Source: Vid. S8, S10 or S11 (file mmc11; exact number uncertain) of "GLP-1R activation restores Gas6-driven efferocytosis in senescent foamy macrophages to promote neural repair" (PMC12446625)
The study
The authors ask how taking up myelin debris affects mouse macrophages after spinal cord injury, and test the GLP-1R agonist exendin-4 (Ex-4) and the Axl ligand Gas6.

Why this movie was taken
It belongs to a set comparing mouse bone marrow-derived macrophages co-cultured with staurosporine-treated apoptotic cortical neurons. Conditions are control, myelin debris, debris plus Ex-4, debris plus Ex-4 with Gas6 knockdown, and the last plus recombinant Gas6. Which condition this is remains unsure; the likely candidates all include myelin debris (1 mg/mL, 12 h). Imaging is label-free optical diffraction tomography, shown in greyscale with no fluorescent marker. Elsewhere the paper reads bright cytoplasmic puncta as lipid droplets; no label identifies the structures here. Single panel; printed clock (h:min:s) runs 00:00:00 to 01:20:00; about 21 distinct frames, so roughly 4 min apart if evenly spaced. Scale bar 5 µm.

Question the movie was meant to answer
Does the macrophage engulf an apoptotic cell during the recording, and if so, when?

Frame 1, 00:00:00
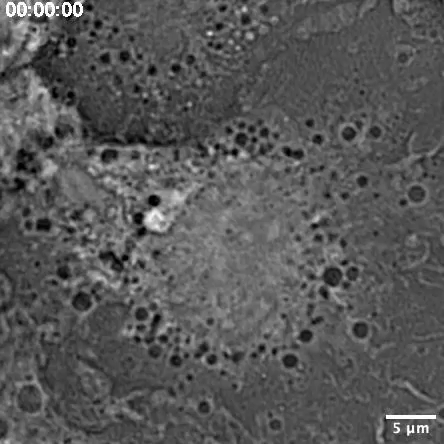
Bone marrow-derived macrophages clear dying cells by efferocytosis. Receptors bind phosphatidylserine on the corpse, directly or through bridging ligands such as Gas6, which activates Axl; actin then drives a phagocytic cup around the target, and the sealed phagosome fuses with lysosomes. The experiment asks whether this machinery still works on apoptotic neurons, probably after a 12 h myelin load; in earlier work, myelin-laden macrophages took up fewer apoptotic cells (PMC4858887).

Tomographic contrast here follows refractive index, so protein- or lipid-dense material looks bright and watery compartments dark. A broadly spread macrophage fills the centre. Its smooth, organelle-poor middle, over 10 µm wide, sits where a nucleus would, but it lacks the envelope and nucleoli that nuclei show in companion recordings, so this plane may miss the nucleus. Many round, low-index vacuoles, up to about 2 µm across, ring that region, most likely macropinosomes or endolysosomes, which suggests an active endocytic system. Thin, curved ridges over the flat periphery may be membrane ruffles or folds. On one side a dense lobe extends to a bright granular mass; it holds a smooth oval patch about 4 µm long and, against the central region, a dense body 2–3 µm wide with three vacuoles beside it. Either could be ingested debris, an apoptotic fragment or clustered lipid, and one plane cannot prove they are inside. The small bright puncta in the neighbouring cell may be lipid droplets. No phagocytic cup around a recognisable whole corpse is evident, so engulfment has not visibly begun, though earlier uptake remains possible.

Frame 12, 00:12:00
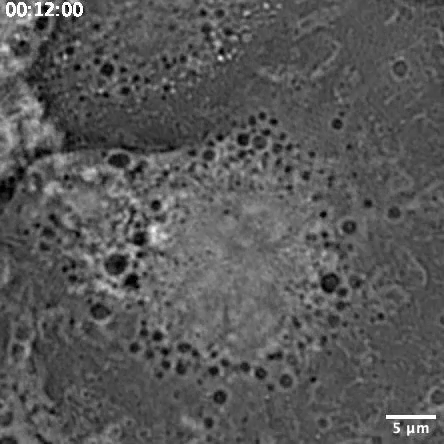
The macrophage keeps remodelling its endocytic compartment but has not begun a visible engulfment. Beside the dense body, an irregular cluster of small vacuoles gives way over 12 minutes to a single round one about 2–2.5 µm wide, enlarging stepwise from 8 minutes on, which suggests fusion or fluid swelling, although one plane cannot exclude a vacuole moving into focus. The curved ridges over the thin periphery re-form from one time point to the next, favouring active, actin-driven ruffles over fixed folds; such ruffles could supply macropinosomes.

The dense body shifts about 1.5 µm together with the surrounding lobe, so it keeps its place in the cell, while losing its sharp bright rim. Digestion could dilute its contents, but a small shift in height would look the same. Nearby, the granular, high-index mass separates from most of the lobe, whose border becomes smooth as a dark gap opens. The mass runs out of the field and seems to hold round vacuoles of its own, so a living neighbour is more likely than a corpse; either way, it is not being drawn in.

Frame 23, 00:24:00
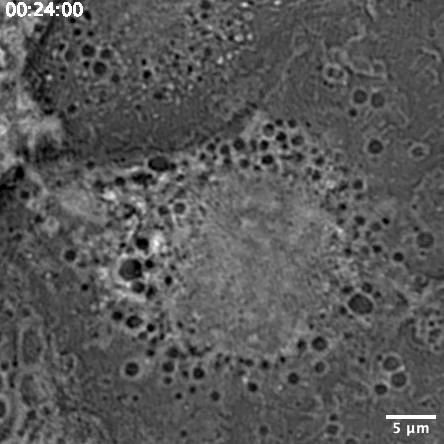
The macrophage is probably taking in fluid rather than a corpse. Over these 12 minutes new round vacuoles, 1–2 µm wide, appear out in the thin periphery among the ruffles, where ridges close into loops, as expected if ruffles fold back and seal as macropinosomes; no sealing is resolved. The cell body has also begun to shift away from the granular mass, by about 1.5 µm, toward part of this ruffling margin. The largest vacuole on the side away from the dense body widens from about 2 to 2.7 µm as it moves outward, roughly half of that travel being the cell body's own; the widening fits fusion or swelling. The neighbouring cell's vacuoles also look larger, so a shared stimulus or a change of focal plane could contribute.

Beside the dense body, small vacuoles press against the large one yet remain separate, which weakens my earlier fusion reading there. The body brightens, then narrows, so digestion is unproven.

The lobe facing the granular mass retracts along its lower flank and tapers toward it, but no cup forms and the mass stays outside.

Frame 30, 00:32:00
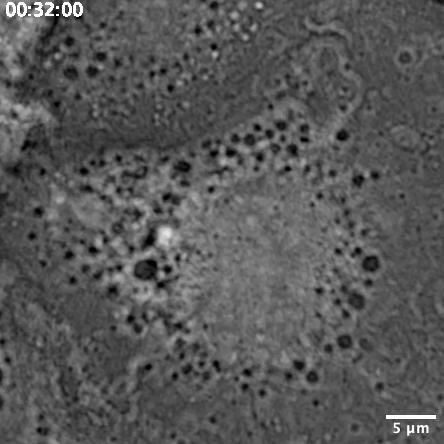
The macrophage now seems to be drawing its fluid-filled vacuoles inward, the usual next step after macropinocytosis. The distinct vacuoles that dotted the outer periphery at 24 minutes fall from about twenty to seven by 28 minutes and stay few at 32, while a row of round ones, 1.5–2 µm wide, gathers against the ring on the side away from the dense body. The ring itself advances outward by only about half a micrometre, too little to explain this. In other macrophages, dynein carries phagosomes toward the nucleus along microtubules, the larger ones most persistently (PMC5719076); macropinosomes probably travel in a similar way. Individual vacuoles cannot be matched with certainty at this interval, and the softer focus at 32 minutes may hide some.

The 2.7 µm vacuole there narrows to about 2 µm, so its swelling was not lasting; fluid loss, membrane recycling or a focus change could each explain this.

By 32 minutes a long curved fold outlines an area several micrometres wide beyond the vacuole-rich edge, probably a large ruffle. It surrounds no recognisable corpse. The dense body becomes rounder and slightly broader without dimming, which gives no support for digestion, and the granular mass remains outside: still no visible engulfment.

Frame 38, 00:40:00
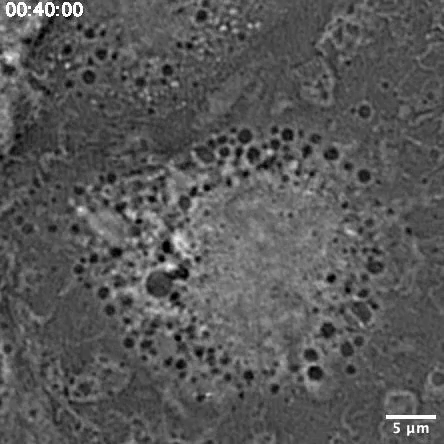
The macrophage shortens its lobe while it keeps enlarging and repositioning its fluid-filled compartments, still without a visible engulfment. Between 36 and 40 minutes the oval patch, dense body and large vacuole all move 1.3–2 µm away from the granular mass, while the vacuole ring on the far side moves much less, as expected if actomyosin pulls in the rear of the cell.

The big vacuole beside the dense body widens from about 2.4 to nearly 3 µm and rounds up while smaller vacuoles press against it, consistent with fusion, though no membrane opening is resolved. Its interior grows paler, so pure water entry is not the simplest explanation; vesicles delivering protein or lipid could raise its index, as could a change of focal plane. Larger vacuoles also crowd the rim facing the neighbouring cell, which fits macropinosomes gathering and merging.

The long fold becomes nested arcs farther out by 36 minutes, then gives way to patches of small folds by 40. This rapid turnover around no visible target supports an actin-driven ruffle over a phagocytic cup.

The dense body loses its compact, round form and turns patchy. Its contents may be dispersing or being digested, but its earlier fluctuations make a changed optical section equally plausible. The granular mass recedes further, making its uptake here less likely.

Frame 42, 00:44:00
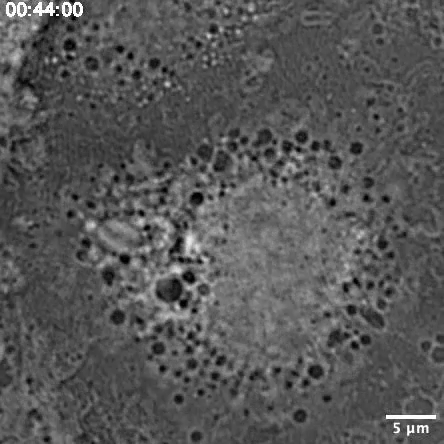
The macrophage shifts its vacuole-rich body about a micrometre farther from the granular mass, still without a visible engulfment. This time the far side of the cell moves too, and many vacuoles keep their arrangement, while the neighbouring cell's move differently, so stage drift alone is unlikely; the flat cell is probably crawling, its body following the lobe it has just shortened.

The large vacuole stops growing at just under 3 µm. Its lumen darkens unevenly, so the earlier paling does not establish delivery of protein or lipid. Small vacuoles still sit beside it as separate circles, giving fusion no new support.

Farther out in the lobe, the smooth oval patch recognisable since the start acquires a bright outline and internal bands, about 4 µm long. It could be a compartment holding debris or a fold seen in section; because it was there from the beginning, its sharpening is not evidence of new uptake. The dense body again looks bright and narrow, undercutting the idea that it was dispersing.

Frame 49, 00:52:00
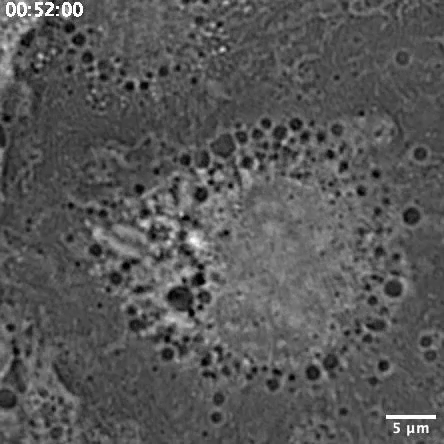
The macrophage appears to be loading another batch of fluid vacuoles, with still no visible engulfment. New round ones, 1.5–2 µm wide, appear in the thin periphery on the side away from the dense body. One first seen there at 48 minutes has a probable match, slightly larger and about 1.5 µm closer to the ring, at 52, consistent with a maturing macropinosome carried inward.

The large vacuole beside the dense body is drawn into a teardrop against a small neighbour at 48 minutes, then is round again at about 2.7 µm with small vacuoles still separate. It was probably deformed by contact or cytoskeletal pulling; a brief fusion is possible but unproven.

The banded oval persists, though narrower, as does the ring of small vacuoles beside it. Ruffles here turn over within minutes, so a retained compartment, perhaps holding debris, is now more likely than a fold. The dense body stays bright and compact, giving no sign of digestion, and the granular mass remains outside.

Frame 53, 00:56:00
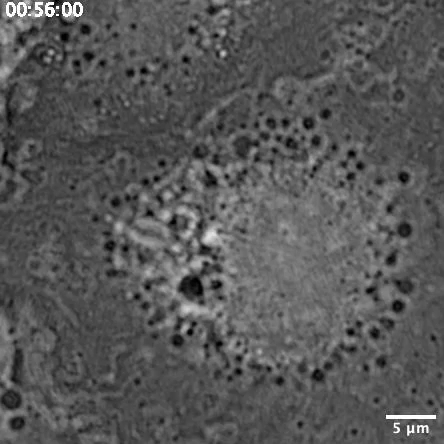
The macrophage moves its whole cell body, with the dense material it carries, farther from the granular mass, still with no visible engulfment. Over four minutes the banded oval moves about 2 µm and the dense body and large vacuole about 1.7 µm, but the organelle-poor centre and the vacuole ring on the far side also advance, by 1–1.5 µm. The lobe therefore compacts only slightly, and most of the shift is translocation of the cell body toward the ruffling periphery. The neighbouring cell's bright puncta do not make a comparable move in that direction, so stage drift is an unlikely cause. This is what a crawling cell does when it advances its body and retracts its rear, probably by actomyosin contraction, though no label shows the force.

The oval keeps its shape while carried with its neighbours, which strengthens the case for a retained compartment over a surface fold. Next to it, what I called a ring of small vacuoles now looks more like a thick, dense, incomplete rim around a lower-index core, about 2.5 µm across, possibly another debris-holding compartment, though focus could contribute.

Some vacuoles leave the outer periphery; inward transport, the advancing cell body and softer focus could each contribute. New long ridges and loops rise toward the neighbouring cell and enclose no recognisable corpse. The granular mass is no longer distinct, and nothing shows it entering this cell.

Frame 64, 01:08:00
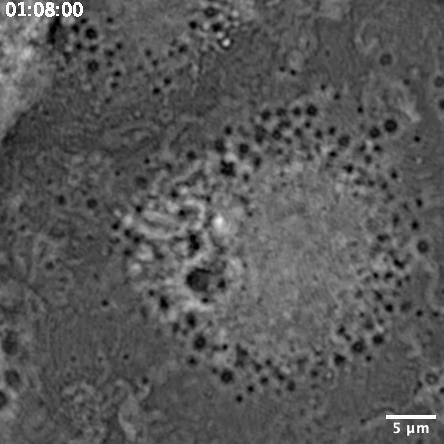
The macrophage keeps carrying fluid vacuoles inward, still with no visible engulfment. At 1:00 several lie in the thin periphery beyond the ring; by 1:04 a likely matching pair is nearer, and by 1:08 it reaches the ring's outer edge, about 5 µm in eight minutes. The cell body hardly advances in those eight minutes, so the stepwise approach favours transport over cell movement or focus change, although identities are inferred. The ring also becomes more crowded on the side away from the dense body, with many small vacuoles, suggesting delivery outpaces fusion or shrinkage there.

The cell's advance stalls: the dense contents of the lobe move about a micrometre farther by 1:00, then stop and slip back slightly by 1:08, as does the cell body. The incomplete rim beside the oval now looks like a hook whose edge meets the oval's outline; the two compartments may be docking or fusing, or may simply overlap in this softly focused view. The large vacuole becomes angular, then elongates toward a small neighbour that remains distinct.

A bright granular mass, perhaps a corpse or another cell, now spreads into view beside the neighbouring cell, roughly 14 µm from the lobe, without a visible cup.

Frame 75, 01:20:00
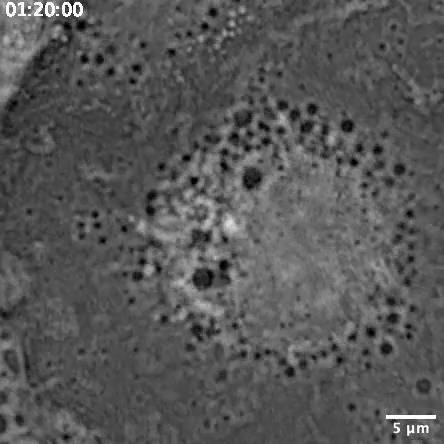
The macrophage ends the recording still processing fluid vacuoles, with no visible engulfment in 80 minutes. At the ring's inner edge, a cluster of tiny vacuoles gives way to one irregular vacuole by 1:12, which rounds up to about 2 µm by 1:20. Fusion followed by membrane relaxation could do this, though no merger is resolved. The large vacuole beside the dense body meanwhile shrinks from about 2.5 to 2 µm with a paler compartment against it, perhaps through fluid loss or membrane recycling; in other macrophages, macropinosomes shrink as sodium and chloride leave and water follows (PMC9203271).

The hook beside the oval closes into a ring with a lower-index core and the oval stays separate, so my earlier suggestion of fusion loses support. The dense body persists, so its digestion remains unproven. The cell body advances less than a micrometre, so its earlier crawl has largely stopped.

The granular mass beside the neighbouring cell recedes, leaving a smooth edge. Because no recognisable corpse is seen held against this macrophage, lack of contact could explain the result as well as impaired efferocytosis; uptake before the recording or outside this plane remains possible.

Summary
Macrophages sample fluid by macropinocytosis and clear corpses by efferocytosis. Both rely on actin-driven membrane movement and lysosomal maturation, but only fluid handling and crawling are apparent here. At 0:00, a spread macrophage already contains many watery vacuoles around an organelle-poor centre, plus a dense body and a smooth oval patch in a lobe that touches a granular mass. Vacuoles become more numerous in the ruffling periphery by 0:24, mostly leave it by 0:28–0:32, and new large ones appear around 0:48–0:52. Another group seems to travel inward from 1:00 to 1:08. This fits macropinosome formation and inward transport, although vacuole identities are inferred and sealing was never resolved.

The macrophage also crawls away from the granular mass. Its body moves about 6–7 µm in 80 minutes, little in the first 12, fastest from 0:36 to 1:00, and hardly at all afterwards. The lobe lies at the rear and shortens from 0:36, then travels with the body, as in the step at 0:52–0:56. The neighbouring cell shows no comparable net displacement, so stage drift does not explain this. Vacuoles beside the dense body swell, deform and shrink; one approaches 3 µm at 0:40–0:44. No fusion was directly resolved, and both dense structures persist to 1:20.

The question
No engulfment of an apoptotic cell is visible between 0:00 and 1:20, so no uptake time can be given. The movie answers only partly. Frames at 0:00, 0:24, 0:44, 0:56 and 1:20 show no cup closing around a recognisable corpse, and the gap to the granular mass widens as the macrophage crawls away and the mass recedes. The mass may be a neighbouring cell rather than a corpse. In a companion recording, a cell touches a rounded cell-sized body by about 0:12–0:16 and appears to enclose it by about 0:28, so this imaging can show a whole-cell engulfment when contact occurs in plane. The oval and dense body may be earlier cargo, but neither is seen entering. One optical section, no corpse label and about four minutes between frames leave rapid or out-of-plane uptake possible. Without proven corpse contact, the result cannot establish defective efferocytosis or identify the treatment.

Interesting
First, one burst of peripheral vacuoles near 0:24 clears within about four minutes, suggesting that macropinosomes form in batches. Confidence is moderate for that burst, which stands out even when focus is allowed for, and low for its recurrence, because later changes are smaller and partly follow focus. Fluorescent dextran, faster volumetric imaging, and actin or dynein inhibition could test this.

Second, the banded oval predates its sharpening at 0:44: a similar smooth patch lies in the lobe from 0:00. Its separation from the dense body falls from roughly 8–9 µm to 6.6 µm by 0:52, then changes little, so the two draw together as the rear lobe shortens. Passive compaction could explain this as well as directed transport of undigested cargo to a perinuclear lysosomal region. Confidence is moderate for a retained structure, low for cargo. Labelled myelin, separately labelled neurons and LAMP1 imaging would distinguish the possibilities.

Third, the neighbouring cell retains clustered bright puncta throughout, while the central macrophage shows few comparable clusters. Individual macrophages may store different lipid loads, which could affect their uptake capacity. Confidence is low, because focus and cell identity matter. Neutral-lipid staining combined with single-cell efferocytosis scoring could test this.

